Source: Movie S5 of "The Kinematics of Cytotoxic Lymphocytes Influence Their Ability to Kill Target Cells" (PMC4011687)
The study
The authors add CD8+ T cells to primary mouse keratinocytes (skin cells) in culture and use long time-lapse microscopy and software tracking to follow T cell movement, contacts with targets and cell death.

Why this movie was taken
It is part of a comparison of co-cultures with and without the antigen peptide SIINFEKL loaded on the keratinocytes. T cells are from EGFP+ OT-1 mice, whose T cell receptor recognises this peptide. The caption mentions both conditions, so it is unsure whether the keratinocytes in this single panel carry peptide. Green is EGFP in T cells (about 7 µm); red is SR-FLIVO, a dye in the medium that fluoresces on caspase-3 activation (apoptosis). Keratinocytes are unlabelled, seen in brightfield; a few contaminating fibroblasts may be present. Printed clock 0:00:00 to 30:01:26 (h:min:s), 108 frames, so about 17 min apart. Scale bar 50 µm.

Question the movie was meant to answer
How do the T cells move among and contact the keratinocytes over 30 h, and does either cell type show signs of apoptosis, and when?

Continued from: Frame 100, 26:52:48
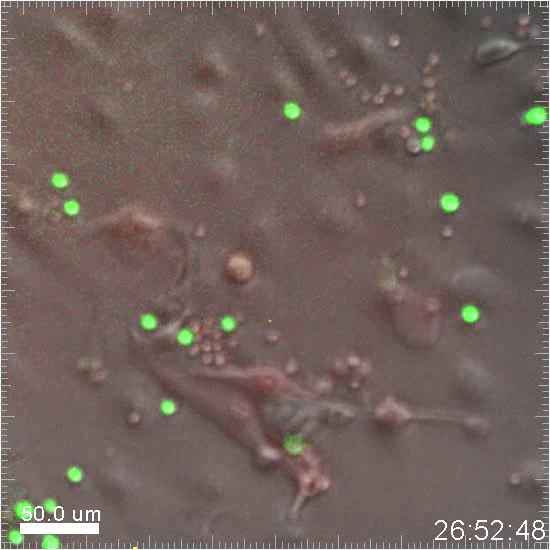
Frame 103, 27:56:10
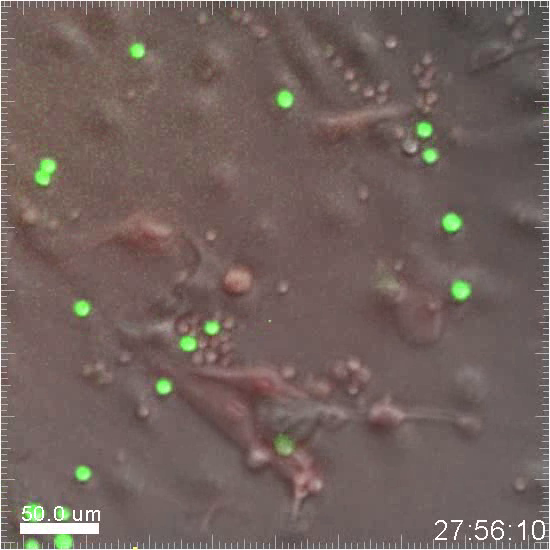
Caspase activation in the left-hand adherent cell now looks likely. Its SR-FLIVO signal, modest at 26:16, roughly doubles by 27:56 and matches the round keratinocyte, while its body is drawn toward its curved edge under continued tension. OT-1 T cells passed close by at 24:30-25:04 but none is seen holding on it, so loss of anchorage is as likely a cause as killing.

Most T cells keep exchanging contacts. The one resting against the small bright unlabelled partner hovers there through 27:33, then opens a small gap by 27:56, leaving the partner SR-FLIVO-negative, which fits weak adhesion or scanning. On the left, two T cells close from about 19 µm to touching. One beside the contracting adherent cell leaves quickly, about 28 µm in 19 min, then slows, while an eastern cell moves outward and reverses about 25 µm. Such unsynchronised turns favour crawling. A T cell enters at the top and another disappears near the right edge, probably by exit, so EGFP+ numbers stay near 18.

The stalk T cell remains dim but rounder, shifting with its SR-FLIVO-positive cell, so defocus and early death both stay open. The round caspase-positive cell persists untouched by T cells.

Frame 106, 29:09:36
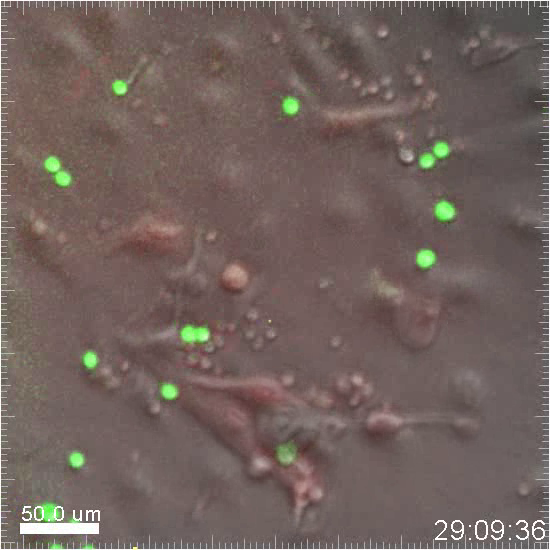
The OT-1 T cells keep forming pairs with each other rather than arresting on targets. Two eastern T cells run toward the pair beside the small bright unlabelled cell, probably about 24 and 45 µm by 28:20 (identities could be swapped), leaving four in a line by 28:43. The newcomers then turn back about 13 and 29 µm. The original pair close until they touch, beside a partner that stays SR-FLIVO-negative. Two left-hand T cells also pivot around each other, and a third travels about 31 µm before pausing near small unlabelled bodies. Reversals and T cell-T cell contacts fit continued scanning with weak LFA-1/ICAM-1 adhesion, though neither molecule is seen. One dim T cell still stays on the SR-FLIVO-positive stalk cell.

The group of small bodies I thought might be clustering loosens: several members move about 25 µm away while two T cells stay and come together, so its cohesion was weak. The left-hand cell's curved edge narrows to a thin, straight strand, consistent with retraction under tension. The round caspase-positive cell persists without T-cell contact, the tinted adherent cells keep their signal, and no further cell turns positive.

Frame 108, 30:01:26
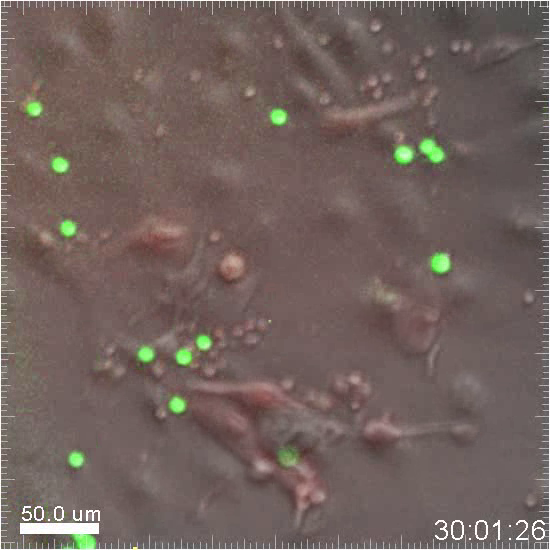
Most OT-1 T cells are still scanning at the end of the recording. In the east, one T cell holds back until 29:36, then probably covers about 45 µm by 30:01 (near 1.8 µm/min) and settles over or against the small bright unlabelled partner, which it hides. The pair already there pivot but stay together. On the left, touching T cells part as one moves about 26 µm, while the upper-left cell travels roughly 59 µm, then pauses. The pair among the small tinted bodies also separates, then partly closes as a third T cell joins. One dim T cell is still attached to the SR-FLIVO-positive stalk cell.

About 15 EGFP+ cells remain, against 25 to 30 at the start; exit at the edges and death both contribute, since T cells were seen fading to tinted bodies. No further cell turns positive here. Over 30 h, at least five adherent-type cells became clearly SR-FLIVO-positive, several during or after hours of T cell contact, alongside many brief contacts without effect. This fits slow killing by prolonged contact; in similar co-cultures CD8+ T cells did not kill keratinocytes lacking cognate antigen (PMC5520949). Loss of anchorage remains an alternative, and these frames alone cannot prove that peptide was present.

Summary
OT-1 CD8+ T cells search for targets by crawling, touching and moving on. Recognition of peptide on MHC class I should stop them and trigger granule-mediated killing, which SR-FLIVO reports as caspase activation. They start round and inactive (0:00). By 3:48 many travel separately in bursts of about 2-4 µm/min between pauses, although fluid or the shifting layer carries some. Most contacts are brief, but a few last hours. Three or four T cells line one keratinocyte from 1:16 to 4:19, one holds on the edge of a contracting cell from 8:29 to 11:52, and two stay on a stalk cell from about 8:00, one of them to the end.

Adherent cells then turn SR-FLIVO-positive one after another: the triangular contracting cell from 11:37, a round keratinocyte at 12:08, the upper arm at 16:19, the spindle cell from 18:43, the stalk cell at 21:25, a 25 µm body at 23:55 and a left-hand cell by about 27:30. Adherent cells also draw into strands and arcs. EGFP+ cells in the field fall from 25-30 to about 15, mostly before 11:21, while T-cell-sized tinted bodies become commoner, through death as well as exit.

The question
T cells mostly scan and exchange partners, with a few arrests lasting hours. Apoptosis begins after about 11.5 h. It is clear in at least five adherent-type cells and likely in two more. The round cell was positive two hours after its last nearby T cell left; the triangular, spindle and stalk cells turned positive with T cells on them. The best case is the stalk cell, negative through about 13 h beside two T cells, then positive within one frame as it collapsed. T-cell death is also supported: EGFP fades stepwise to tinted bodies at 10:19-11:06, 16:19-17:06 and 16:19-17:38. In similar work T cells spared keratinocytes without cognate antigen (PMC5520949), so antigen recognition is the likelier reading. The caption of the study's tracked version of this same field names peptide-loaded keratinocytes, but peptide status is not visible here.

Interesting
1. Killing looks slow: contact of about 3 to 13 h precedes the signal, and the round cell dies after its T cells have gone. The effect may need accumulated hits. Confidence is moderate for the order, lower for cause, because contracting cells may die from lost anchorage. Keratinocytes alone in the same study also formed strands but showed little SR-FLIVO increase. Peptide-free controls, perforin-deficient T cells and calcium imaging would test this.

2. One T cell stays on the stalk cell for over eight hours after it turns positive, and its EGFP drops by roughly a third to a half. It may fail to detach and die beside its target, or go out of focus. Confidence is moderate for the tether, low for death. A membrane-integrity dye and a confocal stack would help.

3. A dim EGFP+ body stays beside the 25 µm body throughout, and that body turns SR-FLIVO-positive at 23:55. It could be a buried or engulfed T cell, or autofluorescent debris. Confidence is low; confocal sections with membrane and lysosome markers would distinguish these.

